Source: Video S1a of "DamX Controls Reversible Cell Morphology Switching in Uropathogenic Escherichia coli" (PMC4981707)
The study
The authors infect cultured bladder cells in flow chambers, and mouse bladders, with the human cystitis isolate UTI89. They compare gene expression between phases of infection and test the role of selected cell division genes, including damX, using deletion and overexpression strains.

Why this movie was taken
It tests the effect of changing damX expression away from host cells. UTI89 carries the plasmid pSKdamX, in which arabinose turns on damX expression and glucose represses it. Bacteria grown overnight with glucose were seeded on a glass slide in a flow chamber, under flowing EZ medium at 37°C. The medium contains 0.2% arabinose from 0 min; 0.4% glucose is added at 270 min. The label at the top of the frame names the current supplement. Single greyscale view, 40× objective, no colour marker; bacteria appear dark on grey. Methods describe each image as a composite of 26 focal planes 0.5 µm apart. One frame every 10 min, 41 frames. Scale bar 20 µm.

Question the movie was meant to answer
What do the shape, length and growth of the bacteria look like under each medium, and do they differ between the two?

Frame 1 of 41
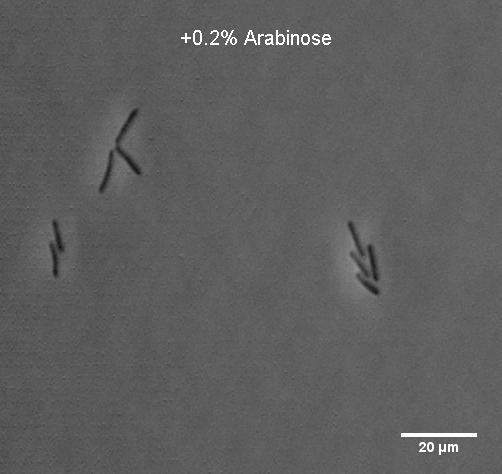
These are UTI89 rods growing on glass, where nutrients arrive by flow and any daughters that stay attached remain beside their parents. An E. coli cell normally elongates by inserting peptidoglycan along its side walls, then splits at mid-cell. There FtsZ assembles a ring that recruits the divisome, which builds the septum and new poles. DamX is an inner-membrane protein of this machinery; in other work, its periplasmic SPOR domain binds septal peptidoglycan stripped of its side peptides, and strong excess DamX makes E. coli filamentous (PMC9233674). Here arabinose drives damX from the plasmid and glucose will later repress it, so the movie can separate elongation from division and test whether any change reverses.

At the start, nine separate rods lie in three small groups. Each is straight or gently curved, with even width and no obvious constriction. End-to-end and staggered neighbours are probably recent sisters, suggesting division was working until lately. The rods measure roughly 8–11 µm, already long for E. coli, which is usually a few micrometres. The paper's control movies also begin with long rods, mostly about 4–10 µm and one near 18 µm, so rich-medium growth or growth before imaging may account for much of this; one frame cannot exclude an early DamX effect. These lengths, not a typical short rod, are the baseline for later change.

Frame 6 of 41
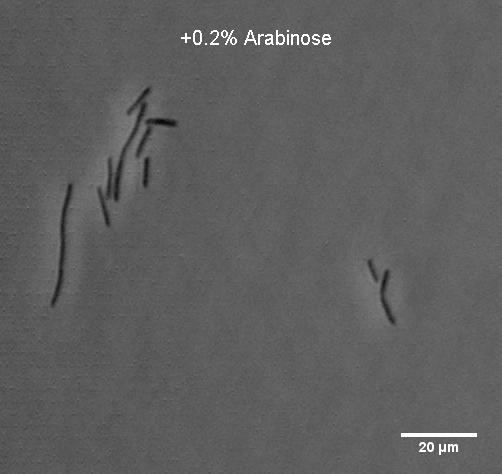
Elongation and division have come apart in some cells but not others. The surviving rod of the left-hand pair lengthens without dividing, from about 9 to 33 µm in 50 min. It adds more length in each interval, roughly doubling every 27 min, as expected if wall synthesis continues along the whole flank. It shows no constriction, so division has probably stalled before visible septation.

In the upper group the divisome still works in several cells: rods of about 13–20 µm split into daughters mostly 7–10 µm long. One cell there has reached about 27 µm, apparently after pinching off a short daughter near one end. Excess DamX could explain this patchwork if cells reach an inhibitory level at different times. In other work, though, araBAD switching is staggered mainly at low arabinose and takes only minutes in nearly all cells at 0.2% (PMC3935871), so unequal plasmid dose, or a delay left by the glucose preculture, is at least as plausible. The movie does not report DamX itself. Rods also vanish from the left-hand pair and right-hand group, probably carried off by flow, so cell counts understate division.

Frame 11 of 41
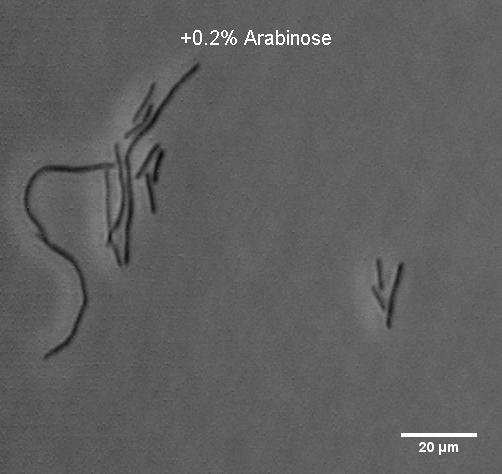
Elongation still outruns division in the longest cells, although the divisome may not be fully shut off. The left filament grows from about 33 to 80 µm in 50 min, roughly doubling in 39 min rather than the earlier 27. Wall synthesis is therefore still rapid, though slower relative to cell length. It bends as it lengthens, probably because surface contact and flow resist sliding. By the end it has a small offset near mid-length, possibly a completed division with the new poles slipping past each other, or just a kink.

The long upper-group cell reaches about 59 µm with no clear septum. Next to it, a rod of about 14 µm splits into two daughters. In the right-hand group one rod divides into short cells while its neighbour reaches 17 µm undivided. Uneven DamX levels could still explain this mix under the same arabinose. The dark transverse rod disappears, probably carried off by flow.

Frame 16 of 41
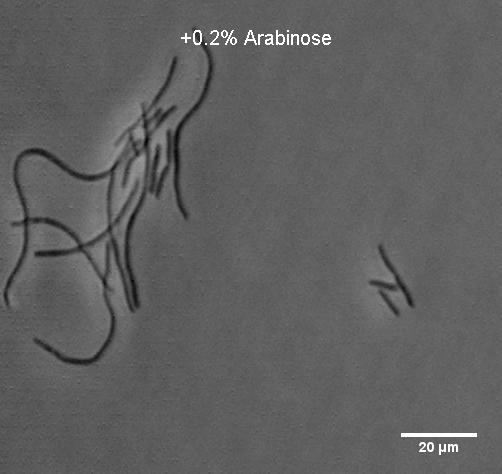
DamX induction is delaying division in these filaments rather than abolishing it. The offset in the left filament was a completed division: its halves slide past each other, and the lower half then splits again. The three resulting filaments are still long, about 35 to 75 µm. The long cell of the upper group also apparently divides, and its right-hand product stretches from about 33 to 53 µm with no visible constriction. A divisome therefore still finishes septation occasionally, at far fewer sites than cells this long could probably use.

The right-hand group shows that growth and division are separable. Two neighbours of about 7 µm, probably sisters, diverge: one splits into daughters that regrow to about 7 µm each, while the other reaches 18 µm undivided. Their total growth is similar, so they differ mainly in septation, perhaps through unequal DamX levels. The former 17 µm neighbour vanishes, probably in the flow. Long filaments now double in roughly 50 to 60 min, slower than before, though overlaps make this approximate.

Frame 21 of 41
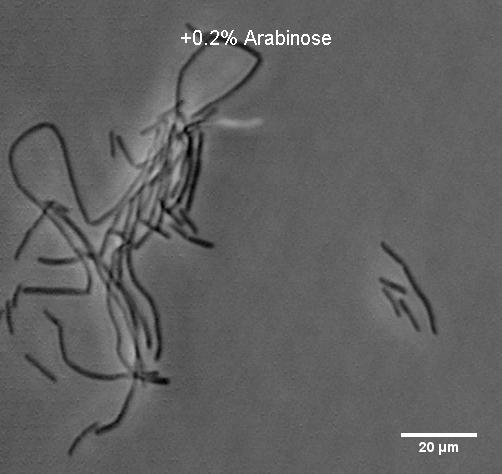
Division is gaining on elongation even though arabinose is still present, so glucose cannot be the cause. The left filaments, smooth curves before, now bend at sharp corners, and some corners open into separate cells: the lower arm of the big loop yields a piece of about 17 µm plus shorter ones. Corners without a gap may be finished septa or just buckles. Short rods also multiply in the upper cluster, although long loops persist there.

The right-hand group shows this most clearly. The undivided sister reaches about 25 µm, then releases a daughter of roughly 6 µm from one end. The daughter is soon gone, probably carried off by flow, while the parent regrows from about 21 to 29 µm in 20 min with no open gap. Such off-centre septation fits a filament with several possible division sites, only one of which fires. Its short neighbours go from two to three.

Counting the shed daughter, the long lineage almost doubles in 50 min, whereas the short neighbours gain about 1.65-fold, doubling in roughly 70 min. The filament therefore grows no more slowly than long filaments did in the previous interval, so slower growth alone poorly explains this septation; falling DamX in some cells is another possibility.

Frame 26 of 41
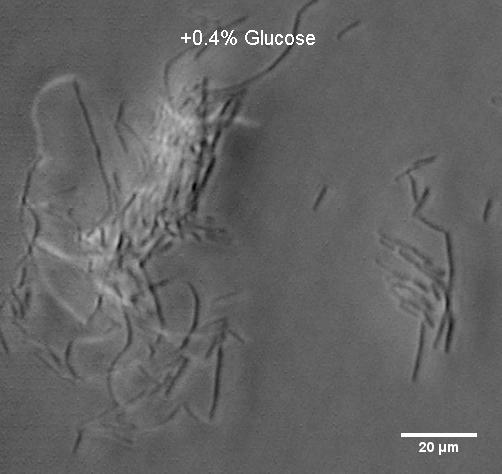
Septation now breaks up many filaments, but the trend began under arabinose, so this interval cannot credit it all to glucose. The label switches at about 220 min by frame count, not the stated 270, leaving roughly 30 min of repression. Glucose lowers cAMP-CRP activity and arabinose uptake, which should shut off araBAD-type transcription, but existing DamX must still be diluted by growth. The right-hand line opens into offset cells as the label changes, too early for much dilution. That supports reading some earlier corners as finished septa.

The large left loop also kinks, then opens, while short cells crowd the upper cluster. Long filaments persist, so recovery is uneven. A filament of nearly 50 µm trailing from that cluster disappears as a similar chain appears beside the right-hand group, probably carried there by flow. The chain then shows separate segments of about 5–8 µm above a longer piece, so the group's expansion is not all local growth. Pale stretches probably reflect lifting or defocus, not lysis.

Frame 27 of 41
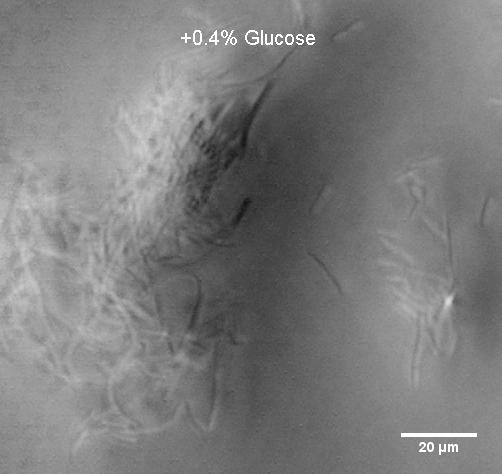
The colony seems to have rearranged mechanically, and this interval says little about septation. The large left loop is no longer traceable and a dense tangle lies below its former place, so the filament probably swung, collapsed or was caught up by flow rather than disassembling by division in 10 min. Cells turn pale together across separate groups and the whole field brightens unevenly, which points to a focus or illumination fault in this one image, not lysis; the packed, dotted look of the upper cluster cannot be read as a change in its cells.

A curved rod of about 13 µm appears on bare glass, probably carried there. Isolated rods stay put and look slightly longer (one goes from roughly 7 to 8 µm, though blur makes this uncertain), consistent with continued growth. Curved filaments persist below the cluster, so recovery remains incomplete. The disturbance falls near the stated 270 min addition, so it could come from a medium change; the label's earlier switch leaves the true start of repression uncertain.

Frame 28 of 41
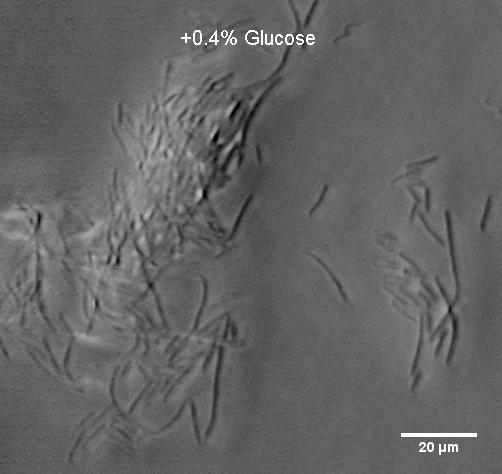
The bacteria are still elongating, and the tangle below the upper cluster now resolves into many separate rods alongside remaining filaments. So much division cannot have occurred in 10 min; sharper focus mostly exposes septa finished earlier. Cells that had paled regain contrast in place, further evidence against lysis.

Side-wall growth is clearest in the isolated cells: the curved rod goes from about 14 to 16 µm and its straight neighbour from about 8 to 9 µm, neither with a clear septum, though blur in the earlier frame limits the rates. Some division is plausible: a roughly 5 µm cell is distinct at one end of a right-hand filament. By contrast, a long filament at the edge of the lower tangle folds into a sharp V but runs on through the fold, so it is probably bent under compression rather than divided.

Filaments of about 25 µm remain. By frame count this is 270 min, so if glucose arrived only now, DamX repression explains none of this fragmentation.

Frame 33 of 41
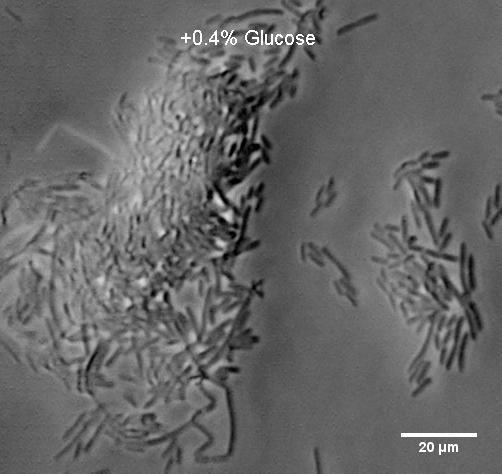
Division now outpaces elongation, so the population is shortening as it grows. Two isolated lineages show this without the crowding. The straight rod of about 9 µm splits into two, then about four cells of 4–5 µm. The 16 µm curved rod first sheds a daughter of about 5 µm from one end, then one of about 6 µm from the other, and becomes roughly six or seven cells, all short except a middle one near 10 µm. In other work, filaments of this strain released from infected bladder cells also make most first divisions toward the poles (PMC9233674). Each lineage about doubles its total length in 50 min, so side-wall synthesis continues while septa form at several sites, including ones left unused earlier.

The right-hand group follows: its roughly 25 µm filament persists for much of the interval, then gives way to shorter, side-by-side cells. This fits glucose repression, with growth diluting existing DamX until the divisome can work again. Because shortening began under arabinose, repression probably strengthens a recovery already underway.

Recovery is still uneven. A long filament below the cluster buckles into a sharp-cornered loop whose arms mostly look continuous, so its corners are probably bends rather than septa.

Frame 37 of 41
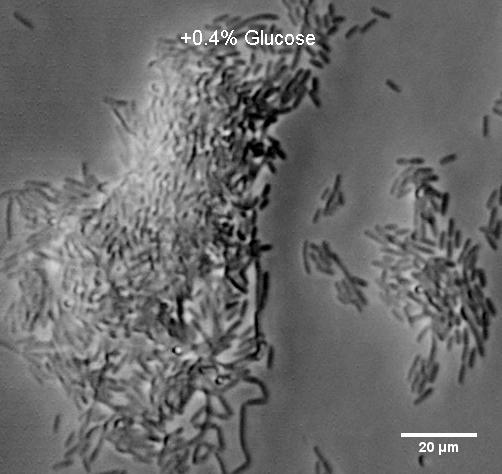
Most visible cells now keep septation in step with elongation, so their lineages expand by adding short cells rather than making longer ones. The isolated straight-rod lineage grows from four to about six cells, and the curved-rod lineage from six or seven to about ten. Each gains very roughly 1.5-fold in total length, yet most members stay near 4–7 µm. Near the top of the colony, a line of about 12 µm gives way to separate cells of 4–5 µm. With glucose present, DamX has probably been diluted enough for ordinary division to resume, though the movie does not measure it.

Recovery is still incomplete. One cell at the edge of the curved-rod lineage lengthens from about 5 to 8–9 µm without a visible septum. Below the main cluster, the sharp-cornered filament divides at least once: its loop opens at the lower tip, where two free ends part. Its longer arm still lengthens and buckles, with over 30 µm showing no clear septum.

The right-hand group thickens as crowded cells overlap, and a few bright rings are probably rods seen end-on. A new 4 µm rod on bare glass most likely arrived by flow.

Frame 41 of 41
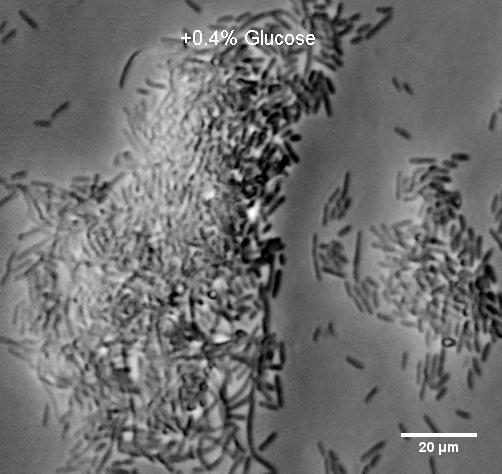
Most bacteria now complete the ordinary cycle: elongate modestly, septate at mid-length, repeat. The clearest case is the isolated 4.6 µm rod on open glass, which lengthens and becomes two daughters of about 3.5–4 µm. Its 1.6-fold gain over 40 min implies doubling in about an hour. More 4–5 µm rods settle nearby, probably shed from colonies or carried in by flow.

Recovery is still uneven. Lines of 12–13 µm flank the curved-rod lineage without clear septa; one has lengthened steadily from 8–9 µm, so it is probably a single cell still late to divide. The sharp-cornered filament loses its buckled loop: the connecting arm thins, then a gap of bare glass leaves an angular piece apart from a stretch of at least 24 µm, so it has divided here too.

Overall, the movie shows filamentation under arabinose and mainly short, growing rods by the end under glucose, so blocked division is largely reversible. Dilution of DamX fits. Fragmentation before glucose prevents crediting repression alone, and no cells were kept in arabinose throughout with the damX plasmid. Rods in the paper's control field, under one unchanged medium, also become shorter with time, so ordinary culture ageing may contribute.

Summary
*E. coli* grows by side-wall synthesis and divides when FtsZ and its partners, including DamX, build a septum. Strong excess DamX is known from other work to cause filamentation (PMC9233674). From 0 to 100 min under arabinose, the bacteria keep elongating while many stop dividing: one rod of about 9 µm reaches 33 µm by 50 min and 80 µm by 100 min. The block is uneven and leaky, because short neighbours still divide and long filaments divide occasionally by 150 min. By 200 min, still under arabinose, filaments are breaking up and short cells are increasing.

The label changes to glucose at about 220 min by frame count. Filaments persist at 250 min, but by 320 min isolated lineages septate at several sites while still elongating. By 400 min most visible cells are short, and a 4.6 µm rod has produced daughters of about 3.5–4 µm. Growth diluting DamX after repression probably contributes, but DamX was not measured. At least one long filament remains.

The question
Partly answered. Under arabinose, many bacteria become long, curved filaments of tens of micrometres that elongate without matching division (frames 6, 11 and 16), although short dividing cells coexist. Under glucose, most visible cells eventually become straight rods of about 4–7 µm that grow and divide (frames 33, 37 and 41). Bacteria grow in both media, so the main difference is how often they divide.

The paper's control movies, labelled as the damX plasmid in glucose (S1b) and the empty vector in arabinose (S1c), show no comparable filamentation: rods start mostly at about 4–10 µm, one near 18 µm, and isolated cells end at 8 µm or less. But the two files show the same bacteria in the same places in all eight frames compared, from first to last. They are overlapping views of one recording, so at least one label must be wrong and they count as one control, not two. Either label would fit a role for DamX, but they cannot together separate DamX from arabinose or the vector.

The shift back to rods is clear, but its cause is not: fragmentation begins before glucose (frame 21), the label disagrees with the stated switch time, control rods also shorten with time in one medium, and no damX-plasmid cells stay in arabinose throughout. Arriving cells and crowding also prevent a clean population count.

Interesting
1. Division partly recovers under arabinose (frames 16–21). Falling DamX or plasmid loss could let the divisome catch up; slower growth alone fits poorly, because one long lineage still nearly doubles in this 50 min. I am fairly sure of the recovery, unsure of its cause. Continuous arabinose with a DamX fusion and a plasmid marker would test this.

2. Probable sisters of about 7 µm diverge, one dividing and one reaching 18 µm, with similar total growth (frames 11–16). Unequal DamX levels near a threshold could explain it, although 0.2% arabinose induces araBAD rapidly and evenly in other work (PMC3935871), so plasmid dose is a likelier source than switching time. Confidence is moderate for the divergence, low for the mechanism. Single-cell tracking with a DamX reporter could relate dose to division.

3. Filaments tend to divide near their ends first: one of about 25 µm releases a daughter of roughly 6 µm (frames 18–19), and the curved 16 µm rod sheds 5–6 µm daughters from each end before its middle divides (frames 28–33). Infection-derived filaments of this strain also make about three quarters of first divisions away from mid-cell, mostly toward the poles (PMC9233674). Confidence is moderate, from two cells. Imaging FtsZ, MinD and DNA would show whether excess DamX stops ring assembly or later constriction.

